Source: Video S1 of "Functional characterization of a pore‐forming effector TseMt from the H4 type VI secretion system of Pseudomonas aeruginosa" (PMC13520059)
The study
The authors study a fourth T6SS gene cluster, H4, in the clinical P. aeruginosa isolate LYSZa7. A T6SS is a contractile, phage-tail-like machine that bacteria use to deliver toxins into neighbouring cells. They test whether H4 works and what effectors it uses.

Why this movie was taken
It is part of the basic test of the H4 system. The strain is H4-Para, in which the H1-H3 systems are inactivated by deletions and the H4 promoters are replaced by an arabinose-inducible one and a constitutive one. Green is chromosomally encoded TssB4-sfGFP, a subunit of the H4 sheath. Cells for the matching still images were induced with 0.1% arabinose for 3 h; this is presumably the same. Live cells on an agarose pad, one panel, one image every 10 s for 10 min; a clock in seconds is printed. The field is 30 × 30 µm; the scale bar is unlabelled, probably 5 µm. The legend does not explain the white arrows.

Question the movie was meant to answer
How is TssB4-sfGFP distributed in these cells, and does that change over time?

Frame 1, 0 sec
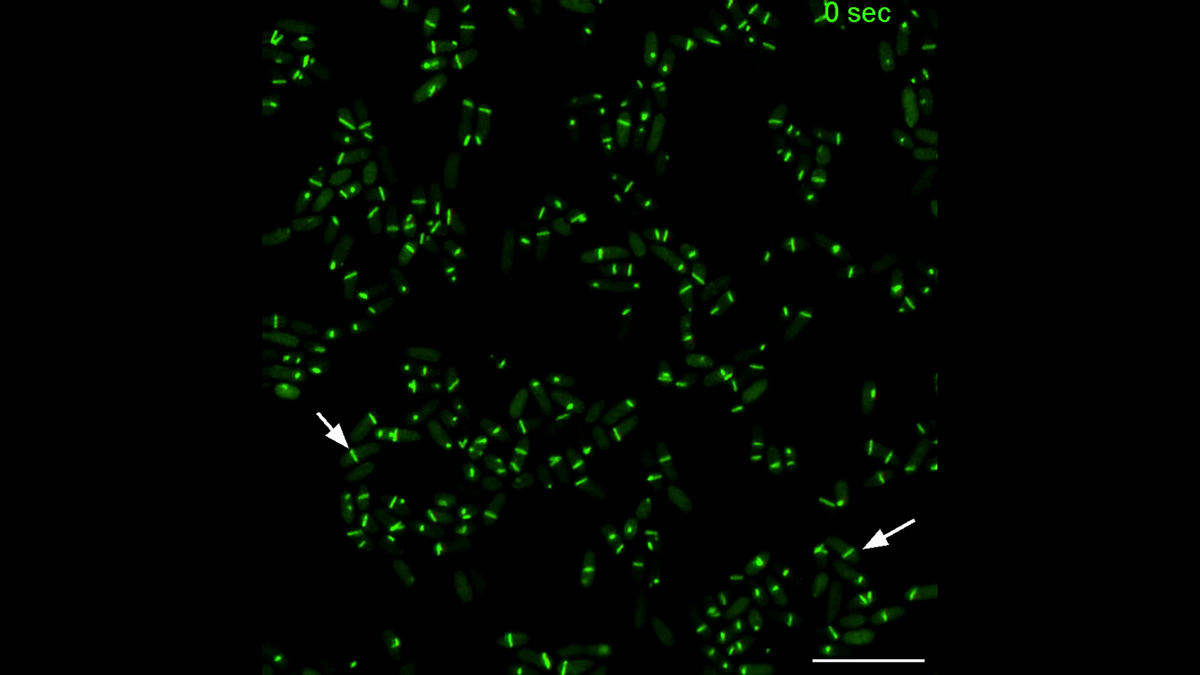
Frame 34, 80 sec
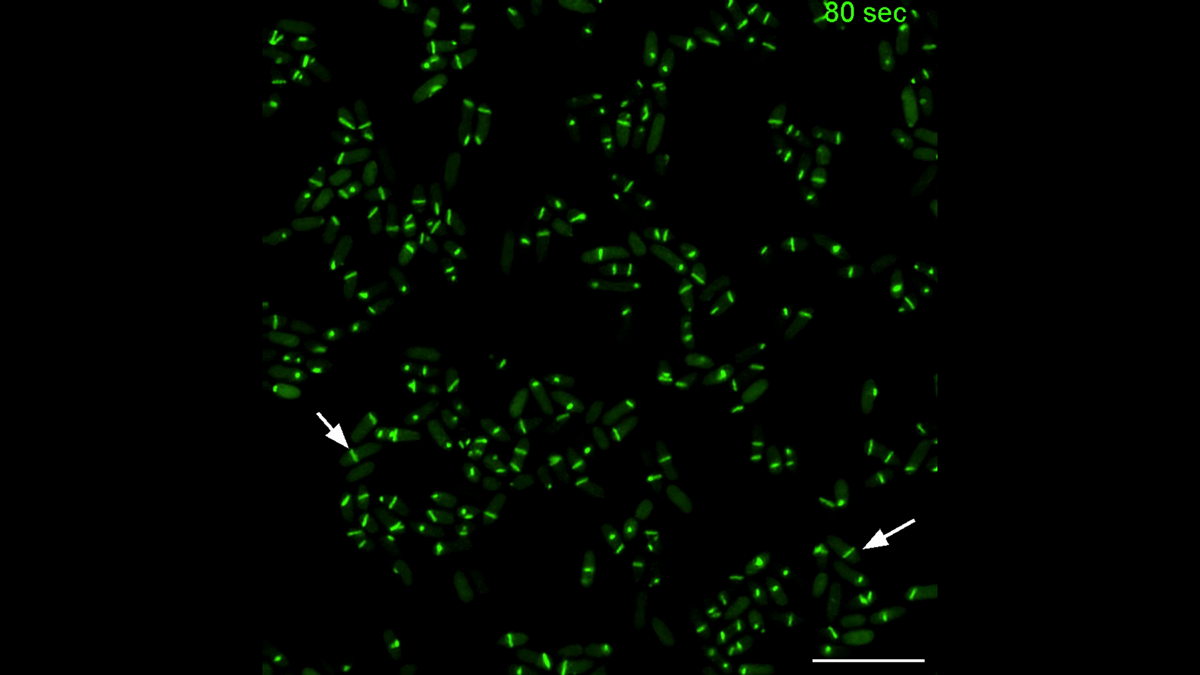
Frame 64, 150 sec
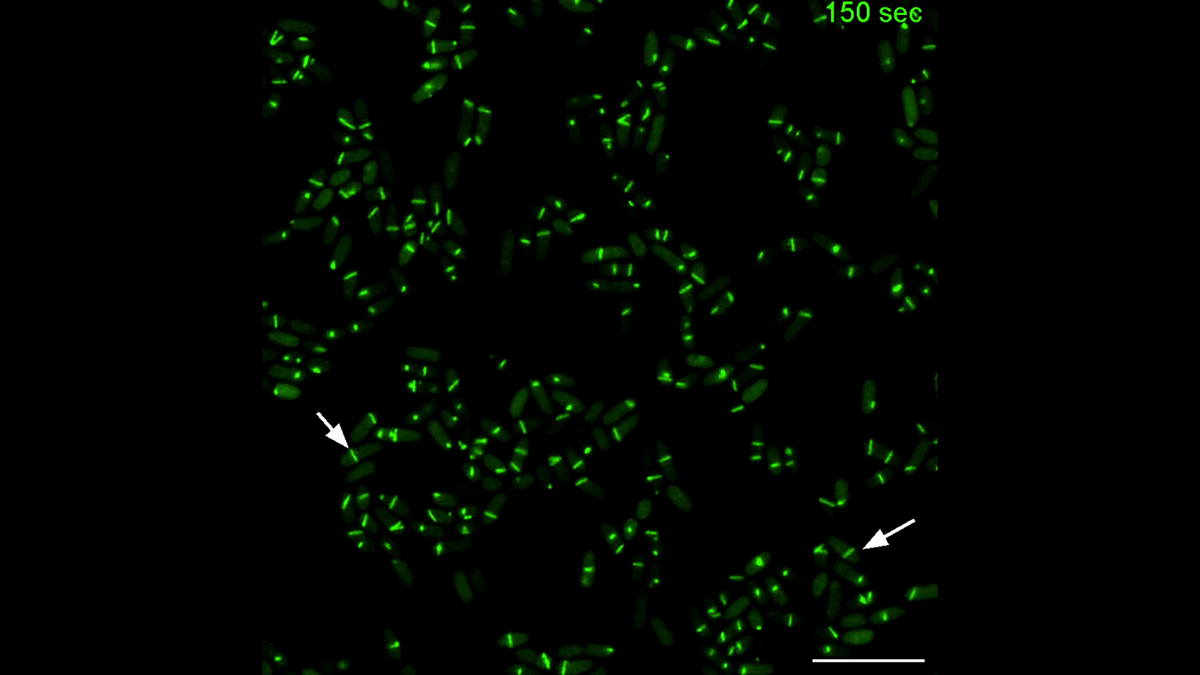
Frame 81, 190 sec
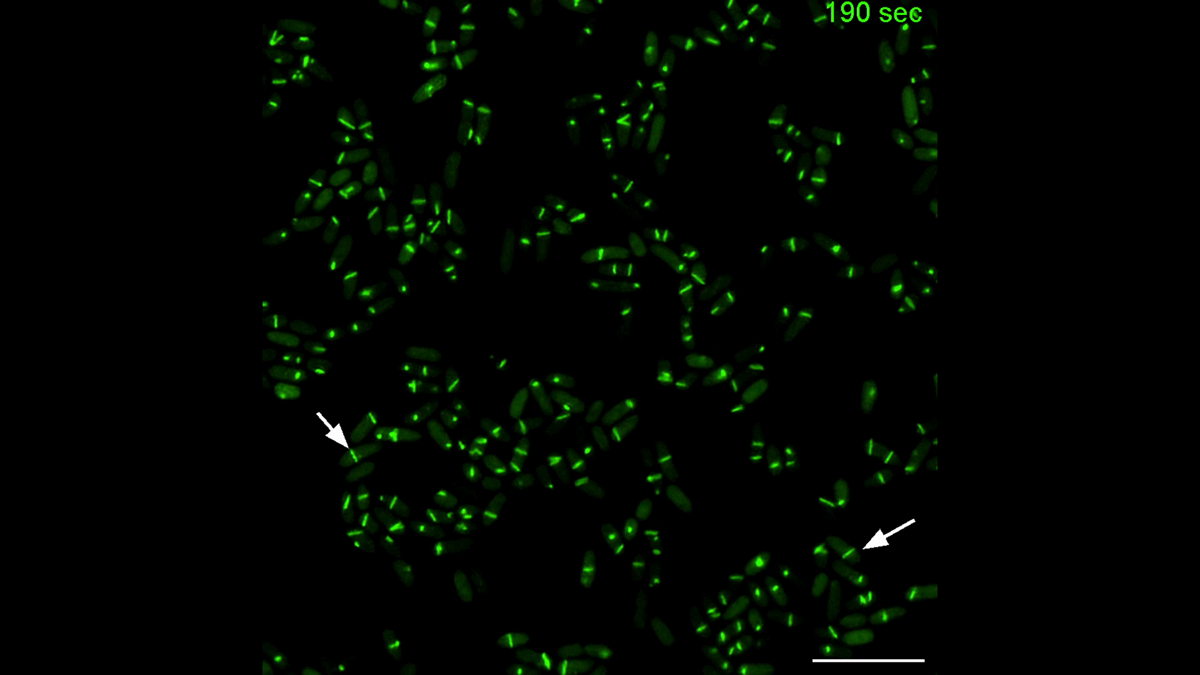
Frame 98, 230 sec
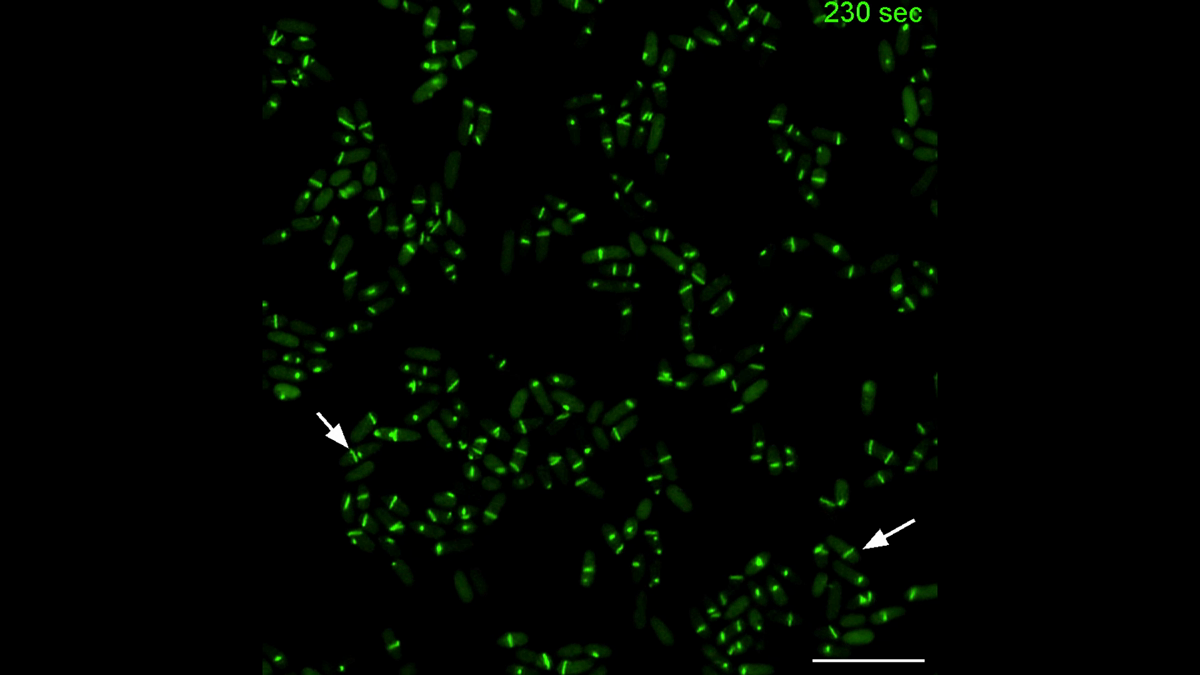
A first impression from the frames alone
Most extended sheaths stand for ten minutes, yet one newly built sheath shortens after about a minute. Frames: by the notes' count, 34 of 36 well-isolated starting bars kept at least three quarters of their length to 600 s. The left-arrowed bar stood at least 360 s, while the right-edge sheath was complete by 260 s and short by 330 s. New sheaths in the upper central cluster and the right-arrowed cell instead held to the end, so age alone does not decide. Inference: H4 may need a trigger that is rare here, or many bars may be stalled by distal anchoring, a missing component or induced expression.

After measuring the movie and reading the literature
Most H4 secretion sheaths stay extended ten minutes
In one filmed field of Pseudomonas cells, 23 of 26 long H4 harpoon sheaths stayed unfired for the whole ten-minute movie while a few sheaths contracted at scattered times, a behaviour already measured for another secretion system (H2) of the same species.

The decisive tests are missing: the movie has one field, only eight births of new sheaths, no native-expression or prey movie, and no marker for baseplate, membrane or anchor. What follows applies to this field and these induced cells.

Most long sheaths are held extended. Of 26 bars of at least 600 nm, 23 never fell below three quarters of their length in ten minutes; the first reader counted 34 of 36. Among 79 bars of at least 450 nm, nine were flagged, of which five are clear shortenings. Two still shorter bars also shortened. Images are distinct and steady, so the persistence is not a repeated-frame or drift artefact.

The contrasting sheath is real. At the right edge a focus appears at 190 s, spans about 0.5 um by 280 s, and drops from 0.54 to 0.34 um between 320 and 330 s with its total fluorescence unchanged, then fades by about 450 s. The left-arrowed bar stood until 360 s and at 370 s became a short bright piece with a faint spot at the arrow end. Seven other new sheaths were still standing at the end, two of them weak cases.

Some measurements go against a simple picture. The number of objects passing the bar filters fell through the movie by more than the tracked losses; overlap and blur contribute, by an unmeasured amount. Extended and contracted sheaths were not classified independently, and the right-edge sheath is shorter than the 600 nm set it is compared with.

Does the quick sheath need its own explanation? The data do not show it. From the standing bars, by hand, 0.26 to 0.47 events were expected among the new sheaths and one was seen, a chance of 0.23 to 0.37. Firing that soon in any of eight has a chance of about 5 to 9 per cent and was chosen after the fact. One event cannot prove random firing either. That bars are stalled by forced expression, lack a trigger, or are anchored at the far side all remain untested; that all are dead is unlikely, since some fire after minutes.

The passages read in the paper report assembly and Hcp4 secretion but no lifetimes. The matching still, Fig. 1C, was not supplied. Video S2 tags another protein and cannot test this.

The behaviour is known: H2 sheaths of the same species stay poised for more than ten minutes, whereas H1 fires within about a minute; V. cholerae mixes quick and prolonged sheaths; E. coli sheaths are held at both ends. What is left as new is only that induced H4 behaves like H2 in this respect.

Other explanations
1) Forced expression (arabinose and Ptrc promoters) or the sfGFP tag stalls many sheaths. For: ~232 foci in one field, no native-expression movie. Against: the induced strain secretes Hcp4 and some bars contract after 250-500 s; neither shows that every bar is active. About 0.2 as main cause. 2) Missing trigger (no prey on the pad). For: few events in pure culture. Against: contraction happens without prey. Compatible with the best reading, untested; about 0.1 as main cause. 3) Dead polymers without baseplate. Against: some long-standing bars later shorten into compact bright bodies. Not excluded for the 23 bars that never fired; about 0.05. 4) Display, drift or repeated frames. Excluded for the persistence: 61 distinct images, no drift, growth and loss seen elsewhere. 5) Two kinetic classes (quick and stalled). Allowed, rests on one event.

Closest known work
Nearest: PMC7896307 (opened). It measures time to contraction: long-TssA systems, including P. aeruginosa H2, remain extended and poised for longer than 10 min; short-TssA systems (H1, P. putida K1) assemble and fire in 20-70 s. Same behaviour and species; differs in cluster (H2, not H4) and expression (rsmA mutant, native tssB2 locus). PMC6745524 (opened): V. cholerae, about two-thirds contract <5 s after assembly and ~27% stay extended for a prolonged time, so mixed fates in one strain are known. PMC6450956 (opened): E. coli sheaths attached at both ends, static waiting phase, 33.6% of contractions towards the distal end. PMC7545191: title and abstract only. PMC5952395: could not be opened. The one H4 search returned no other paper on H4 sheath dynamics. Left as new: only that induced H4 shows the same long residence.

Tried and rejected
Region-threshold bar grouping split touching bars and flickered, so it was used only to list candidates. The left-arrow line profile was contaminated by the neighbouring sheath; the image strip was used instead. First guesses for the right-edge cell were cells with wandering foci; the right one is at (655,455). The direction of contraction at the left arrow cannot be assigned, because its birth was not filmed. My first draft said that bars were shown to end at both cell sides and that the mean wait is hours; both are withdrawn, as neither was measured.

